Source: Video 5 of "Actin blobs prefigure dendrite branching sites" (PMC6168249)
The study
The authors film fluorescent F-actin markers in the dendrites of class IV dendritic arborization (da) sensory neurons in intact, living Drosophila larvae, and ask how F-actin is distributed in dendritic shafts, how it behaves over time, and how this relates to dendrite growth and branching.

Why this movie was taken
Most of the study uses the F-actin probe LifeAct. This movie uses a second, independent probe, GMA (GFP fused to the actin-binding domain of moesin), as a check on the first. No mutant or drug treatment is indicated. Green is GMA, so brighter green means more labelled F-actin; no separate dendrite marker is shown. Single panel. The study's larvae were mostly early third instar (about 72 h after egg laying); the stage for this movie is not stated separately. A printed clock runs from 0 to 394 s, with about 11 distinct frames, so roughly 40 s apart (estimated). The red line above the clock appears to be a scale bar; its length is not given.

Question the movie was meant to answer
How is the GMA signal distributed along the dendrite, and does that distribution change over several minutes, and if so how?

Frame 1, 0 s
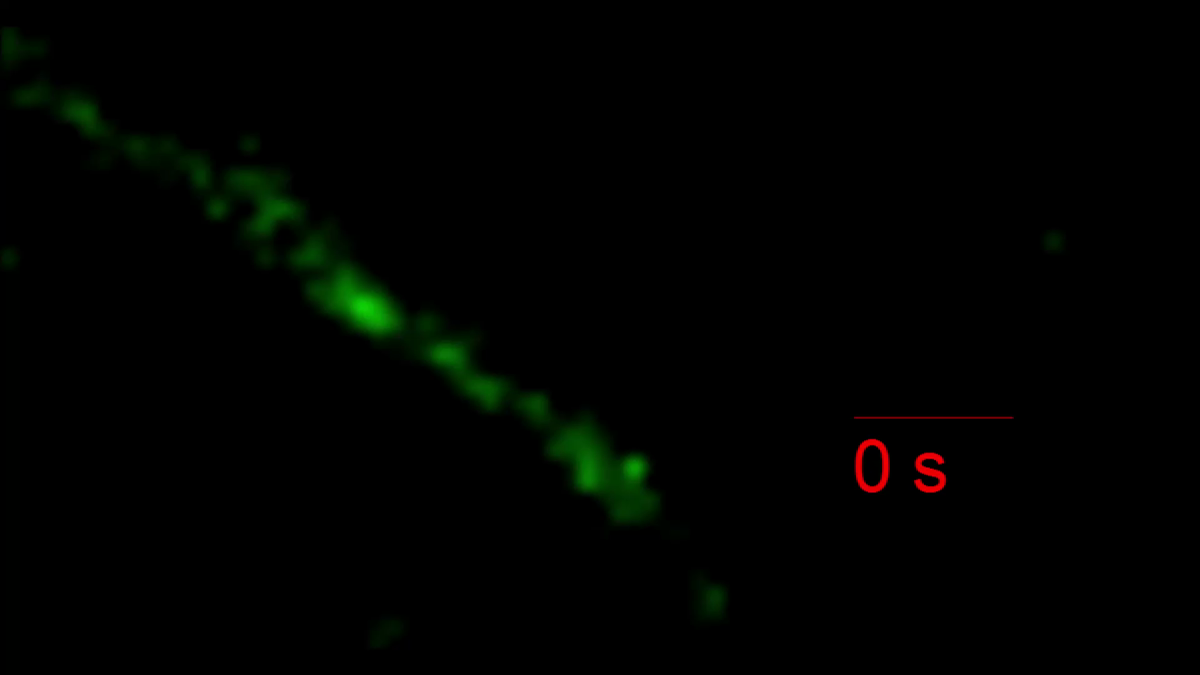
Class IV da neurons spread highly branched sensory dendrites beneath the larval epidermis, where they detect noxious stimuli. Microtubules support the main dendrite shafts, while actin filaments lie under the membrane and, in other work, drive the thin, motile terminal branches. Filaments persist only while assembly and crosslinking balance severing and depolymerization, so a local F-actin pool can grow, shrink or relocate within minutes. GMA binds filaments through the moesin actin-binding domain, so its signal reports F-actin, over some unbound probe. The movie tests whether this second probe reveals an uneven F-actin distribution in the shaft, and whether that pattern is fixed or changing.

At the start, the dendrite already holds its F-actin unevenly. One elongated enrichment dominates the middle of the visible stretch, and a broader, weaker one lies further along with a compact punctum at its side, possibly the base of a small branch. Between them, smaller, dimmer patches form a broken chain. The near-dark gaps probably contain F-actin too sparse to detect rather than breaks in the dendrite. Without a membrane or volume marker, a local swelling or branch point could also contribute to the brightest patch, and a single frame cannot show whether any patch is stable.

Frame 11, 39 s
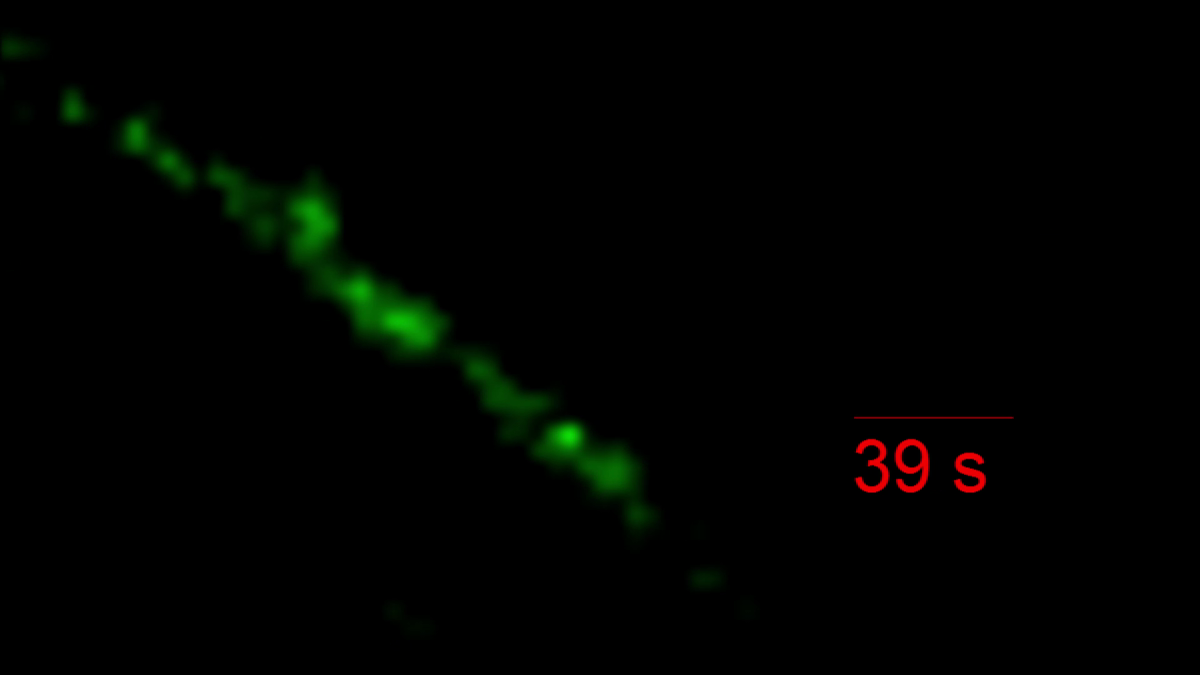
The dendrite keeps an uneven F-actin distribution but redistributes it within 39 s. The main central enrichment persists, slightly dimmer at its peak and now longer, with a second maximum along it. A neighbouring weak patch has become a distinct, brighter enrichment, while further along a compact spot brightens until its peak rivals and slightly exceeds the central one. The punctum beside the broad patch no longer stands out, so it could have been a transient assembly rather than a stable branch base.

The central enrichment and the patches on its near side are displaced further along the shaft by a similar amount, about a quarter of the scale bar. Tissue movement in the living larva probably explains much of this, so it is not yet evidence of F-actin travelling along the shaft. The far part of the dendrite does not clearly share the shift, so the movement is not a rigid drift of the whole field. The unequal brightening and fading fit local filament assembly, bundling and disassembly better than a simple shift, although small focus changes could contribute. One interval cannot separate turnover from short-range redistribution.

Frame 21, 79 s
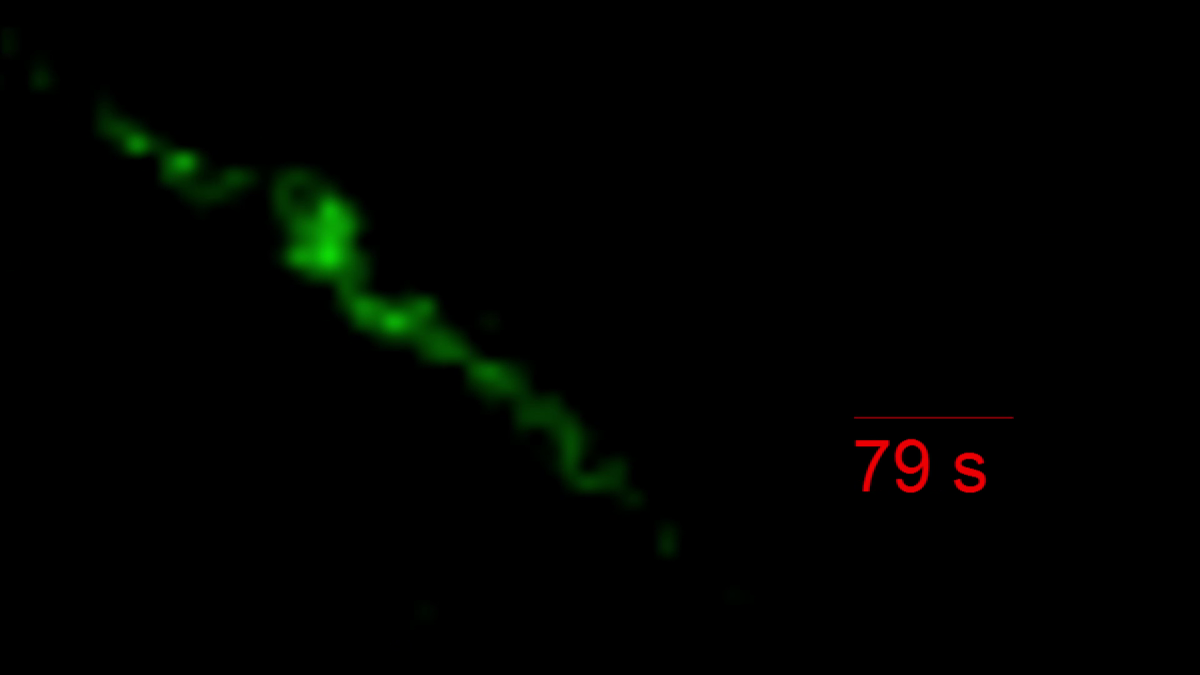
The dendrite's dominant F-actin enrichment changes place. The neighbouring patch that appeared by 39 s is now the largest and strongest, while the former central enrichment narrows and dims. Further along, the compact spot that rivalled the central peak is gone, leaving only thin, weak, winding signal, so that assembly was short-lived. On the far side of the new enrichment, two small foci strengthen even as a weak stretch beside them fades.

These neighbouring regions change in opposite directions with little common displacement, so bulk tissue movement explains this interval less well than the last. Probably filaments assemble or bundle in one stretch while severing and depolymerization thin another; F-actin or its regulators could also be moving along the shaft, but 40 s sampling cannot link the patches. Local focus changes could still contribute. The dim-centred edge of the enlarged patch may reflect cortical F-actin around a swelling, though without a membrane marker that is a guess.

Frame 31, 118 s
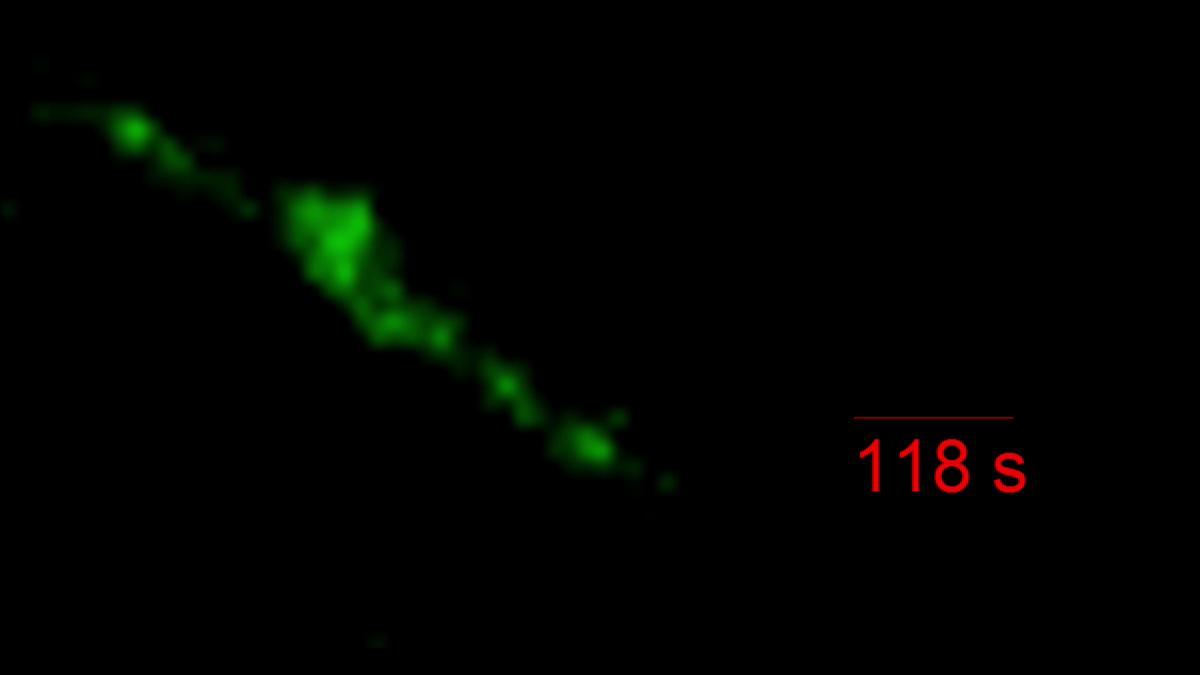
The dendrite keeps its dominant F-actin enrichment for a second frame and enlarges it while remodelling the weaker pools around it. That patch stays in place and gains about a quarter more total signal, although its peak softens and the signal spreads more evenly, so filaments are probably still being added across it. The dim-centred edge has filled in, which weakens my guess of a cortical shell around a lasting swelling; a transient loop of filaments now seems at least as likely. The adjoining former central enrichment also persists, with little change in total signal.

Further along, the stretch that held only thin, winding signal has regained a compact enrichment, and the signal between the patches has thinned into gaps. F-actin rose and fell in this stretch earlier, so it may be a site of repeated assembly, although a focus change could also hide and reveal one pool. On the opposite side, one of the two small foci strengthens as its neighbour fades. Filament turnover, probably local, therefore seems to run at different paces: the large pool outlasts 40 s, while small ones change within it.

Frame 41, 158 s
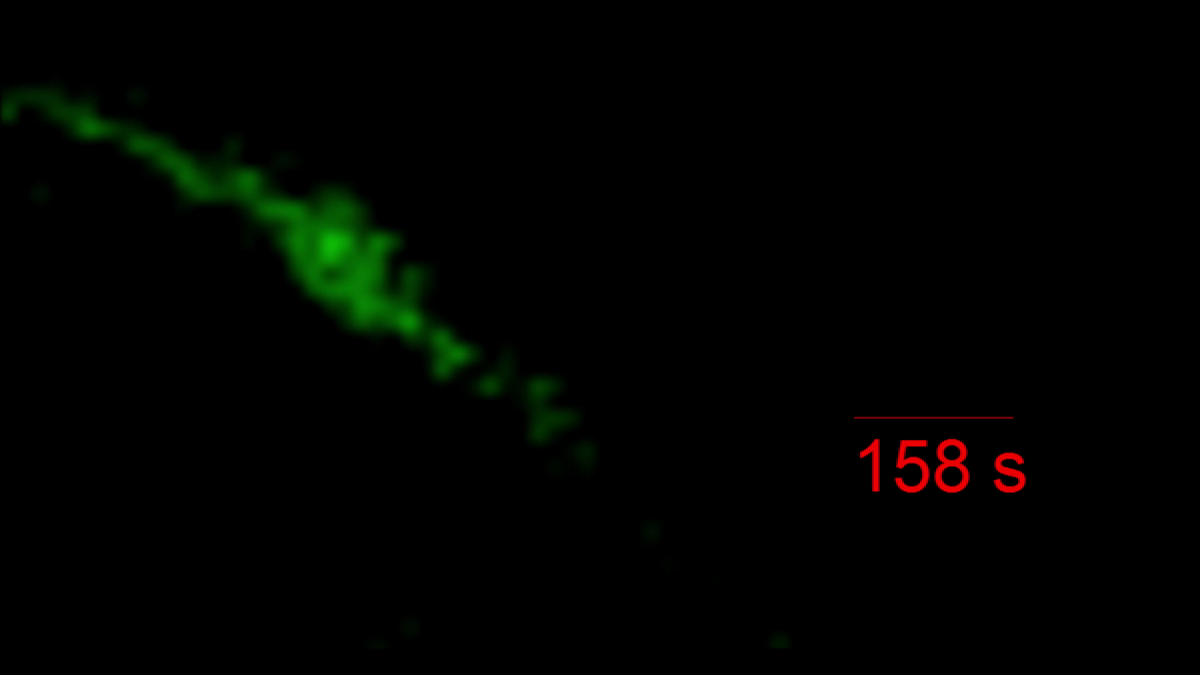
The dendrite's F-actin shifts toward one side of its dominant pool within 40 s. On the side where a compact focus had strengthened, a thin strand now runs almost unbroken into that pool, replacing both the focus and the gap. Probably new filaments assembled or bundled along this stretch, or F-actin spread from the focus and large pool. On the opposite side, the compact enrichment that had returned by 118 s is lost again, leaving faint fragments. This supports repeated assembly and loss there. A gain at one end and a loss at the other could also come from tissue tilting through the focal plane.

The large pool stays in place for a third frame but reorganises. Its total signal hardly changes, yet it is spread over a longer stretch and is dimmer around one bright focus, so filaments were probably loosened or redistributed rather than lost. A small dim centre reappears beside that focus, so the hollow filling in at 118 s does not settle the choice between loop and cortical shell. Short side extensions could be nascent protrusions or just irregular F-actin edges.

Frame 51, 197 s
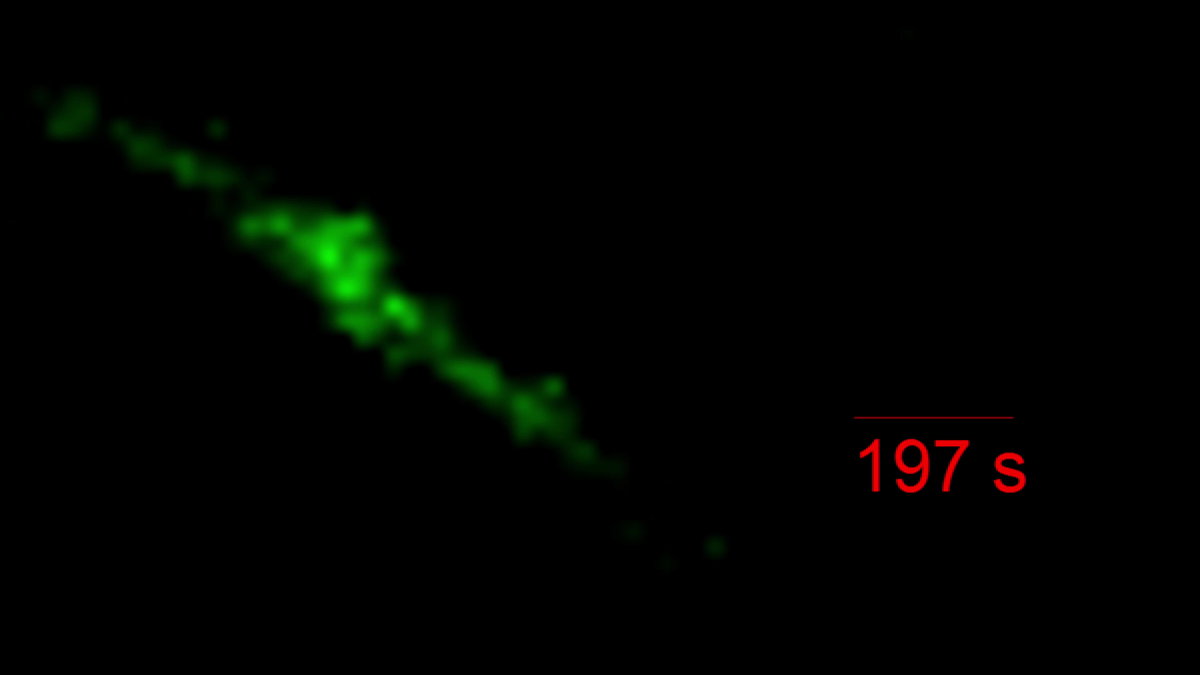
The dendrite's dominant F-actin pool strengthens again after dimming at 158 s, while the pattern on either side of it reverses. The pool stays in place for a fourth frame, but its single focus gives way to several brighter ones, one set slightly apart toward the former central enrichment. Filaments in it are probably being assembled and bundled anew, so the pool persists as a site while its internal arrangement changes within 40 s.

The thin strand that joined the pool at 158 s dims and breaks into patches, with a gap now at the junction, so that continuous stretch was short-lived. On the opposite side, faint fragments strengthen into a nearly continuous chain. This opposite swing could reflect local turnover or the tissue tilting back through focus, though tilt alone poorly explains the pool's internal rearrangement. The dim centre has closed again, and the short side extensions have not lengthened, which favours transient filament irregularities over a lasting swelling or growing branches.

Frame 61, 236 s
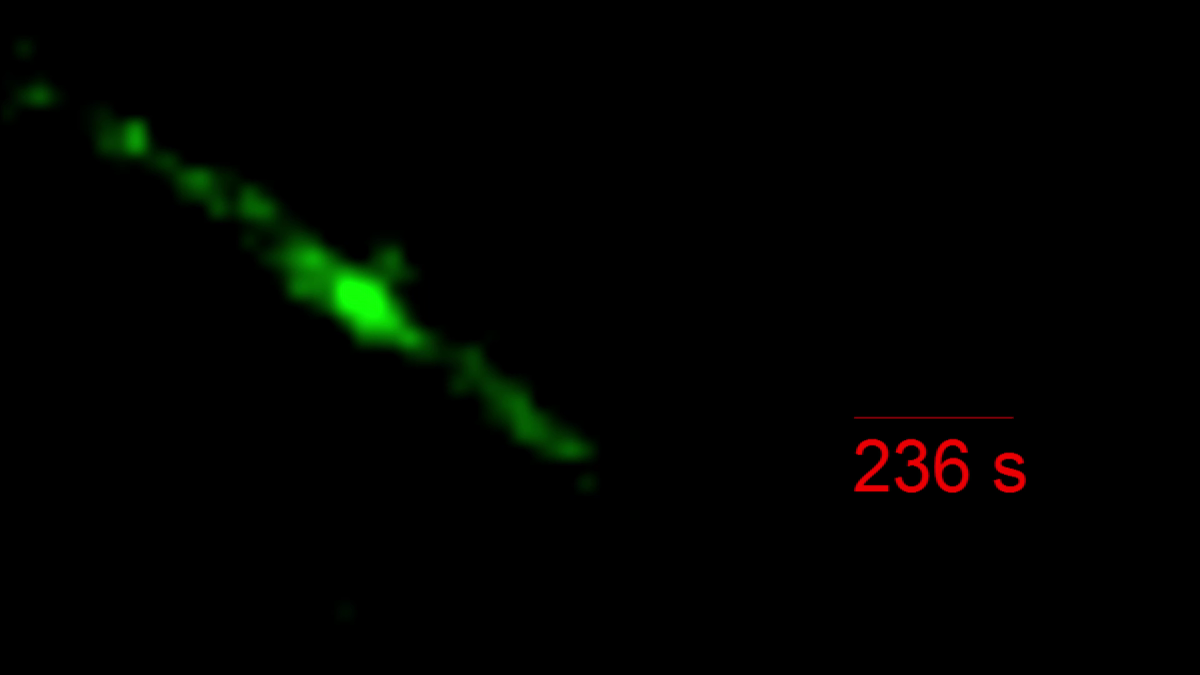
The dendrite's dominant F-actin pool condenses into one compact core, the strongest signal so far, while its outer parts thin. The broad, multi-focal pool of 197 s narrows, and the core sits between its former foci and the one set apart toward the former central enrichment. Probably filaments were gathered and bundled there, by crosslinkers or perhaps myosin, or new filaments assembled at the core as the margins depolymerized. The core looks saturated, so total F-actin may not have risen.

The flanks swing again: the strand toward the once-strengthening focus rejoins the pool as a beaded chain, while the opposite side dims beside the core and loses its near-continuity. This repeated seesaw keeps tissue tilt plausible, but tilt alone would not readily turn several foci into one. A faint side lobe remains beside the core, either a remnant of the pool's wide edge or a nascent protrusion; one frame cannot decide.

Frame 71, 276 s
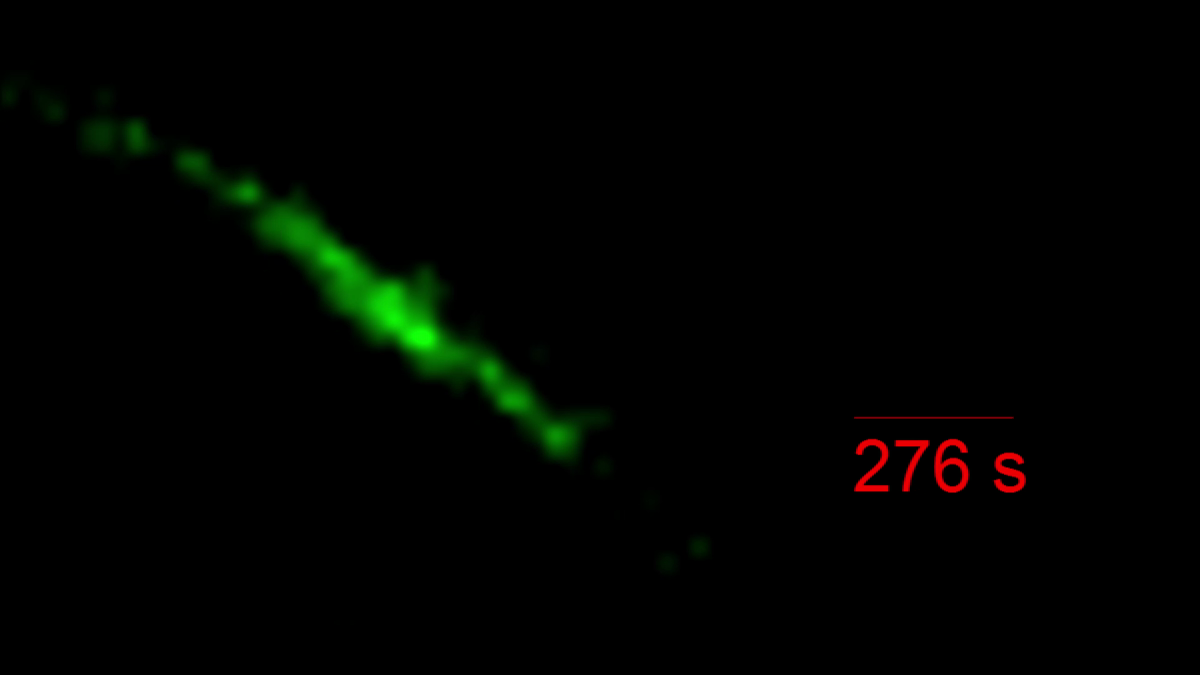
The dendrite's condensed F-actin core loosens within 40 s into a long, nearly continuous enrichment. The core of 236 s gives way to a longer pool that extends along the shaft on both sides, with two close maxima, the farther one still saturated. Probably its bundle was partly severed or uncrosslinked while filaments assembled or spread outward, so condensation was transient.

The brightest region and side lobe both shift further along the shaft by about a quarter of the scale bar, onto the stretch where the former central enrichment lay, while patches near either end stay roughly in place. Whole-tissue drift would move all of them, so short-range F-actin movement along the shaft is possible, as is loss on one side with new assembly on the other. If it is the same lobe, its shift makes a fixed branch base less likely.

The flank ahead of the pool strengthens into beads and rejoins it. On the opposite side, signal fills in only next to the pool, while the outer beads lose more than a third of theirs. The outer flanks therefore seesaw for a further interval, which keeps tissue tilt plausible for them, although tilt alone would not readily carry the pool along the shaft.

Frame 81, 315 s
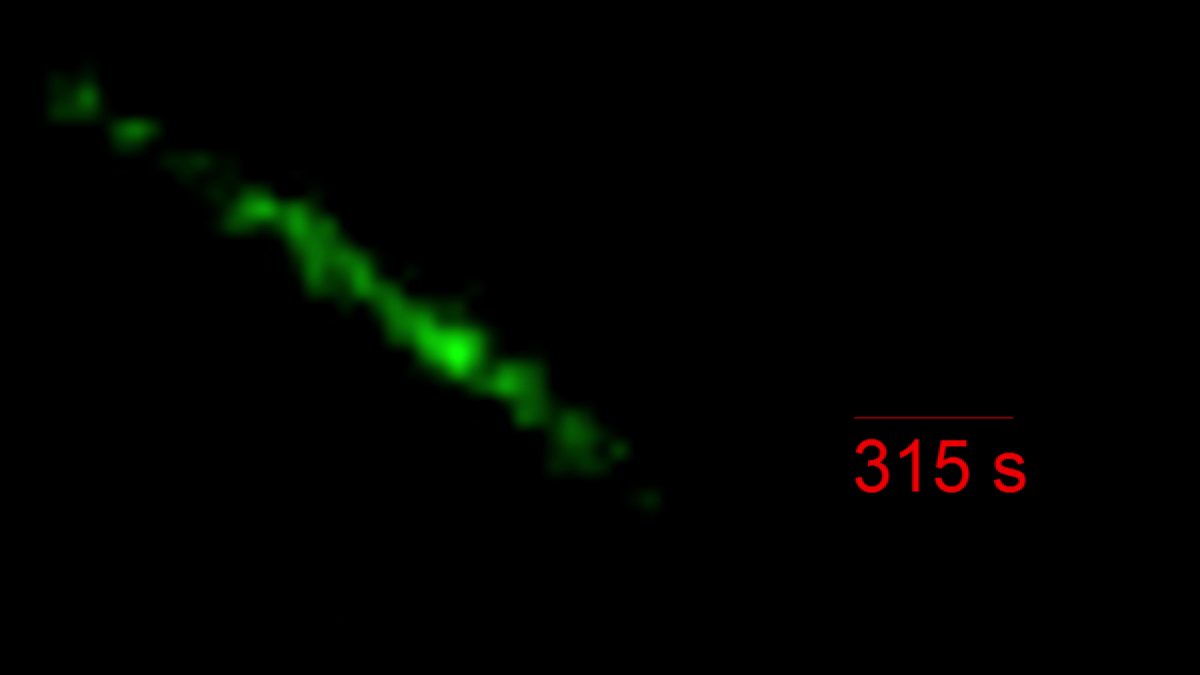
The dendrite's strongest F-actin lies further along the shaft again, now as one narrow peak. The two close maxima of 276 s give way to one, and the flank behind narrows into irregular strands around a dim notch. The pool narrows mainly by losing its trailing part: signal just behind the peak roughly halves, while the stretch at and ahead of it gains about a third. The brightest stretch holds a smaller share of the dendrite's F-actin than before, so this is not a second gathering like that at 236 s. Severing or depolymerization behind the peak with assembly at its front would probably produce this; movement of the filaments themselves would look similar.

The peak has advanced by a quarter to almost half of the scale bar, depending on which earlier maximum it is matched to. The beads ahead merge into a blocky patch and a weaker, broader one separated by a gap, with little clear displacement, and a patch near the opposite end hardly moves. Whole-tissue drift therefore does not explain the advance, although locally uneven tissue motion could.

The side lobe is nearly gone, leaving at most a faint shoulder, which favours a transient F-actin irregularity over an established branch. A focus change could contribute to its loss.

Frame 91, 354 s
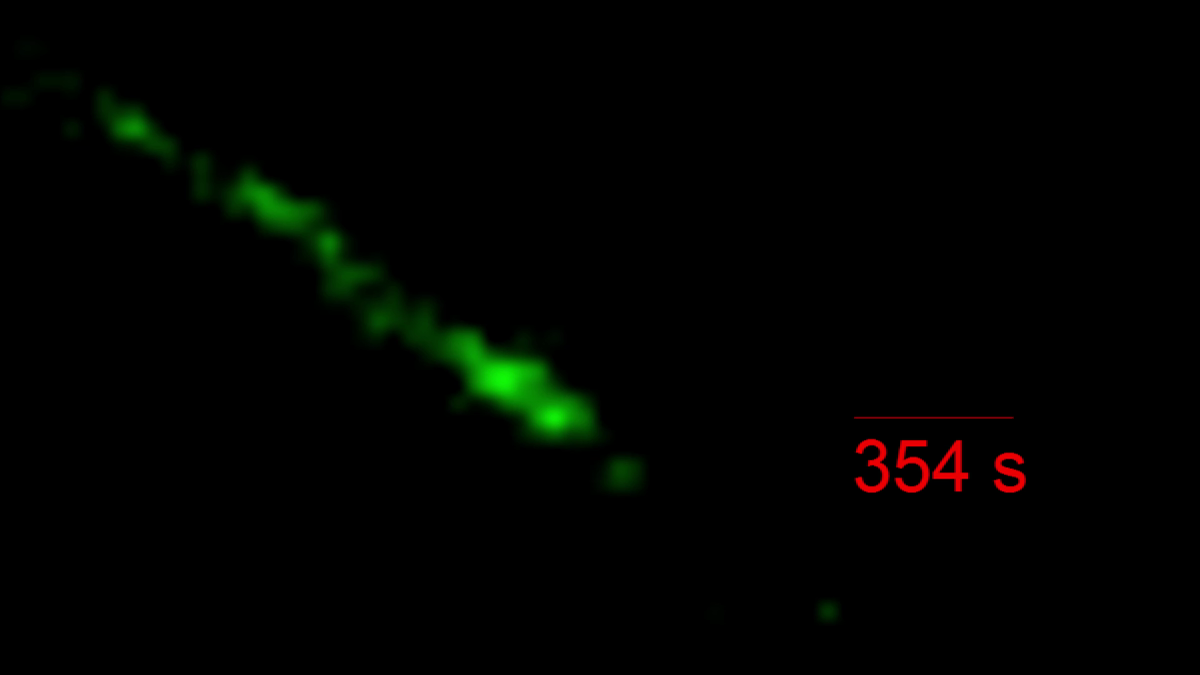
The dendrite's strongest F-actin now lies further along the shaft, beyond the stretch where the former central enrichment lay, and forms a double pool of two strong foci, while the flank behind it thins into weak, winding strands. Either filaments moved along the shaft, or the former peak depolymerized to the shoulder now seen near its place as the blocky patch strengthened and new filaments assembled beyond it.

Movement gains some support: the peak, the blocky patch and the weaker patch beyond could each have advanced by nearly the same distance, about a third of the scale bar, in the direction the peak took in the last two intervals. Patches toward the opposite end hardly move, so whole-tissue drift fails, but local stretching of the body wall could shift one part of the dendrite and thin the flank. A stretch of that size would dilute the flank by only about a fifth, yet the flank loses about half its signal, and stretch would not brighten the second focus so strongly. Local loss behind the pool and assembly or bundling within it therefore probably contribute. Sampling every 40 s cannot settle whether the patches are the same.

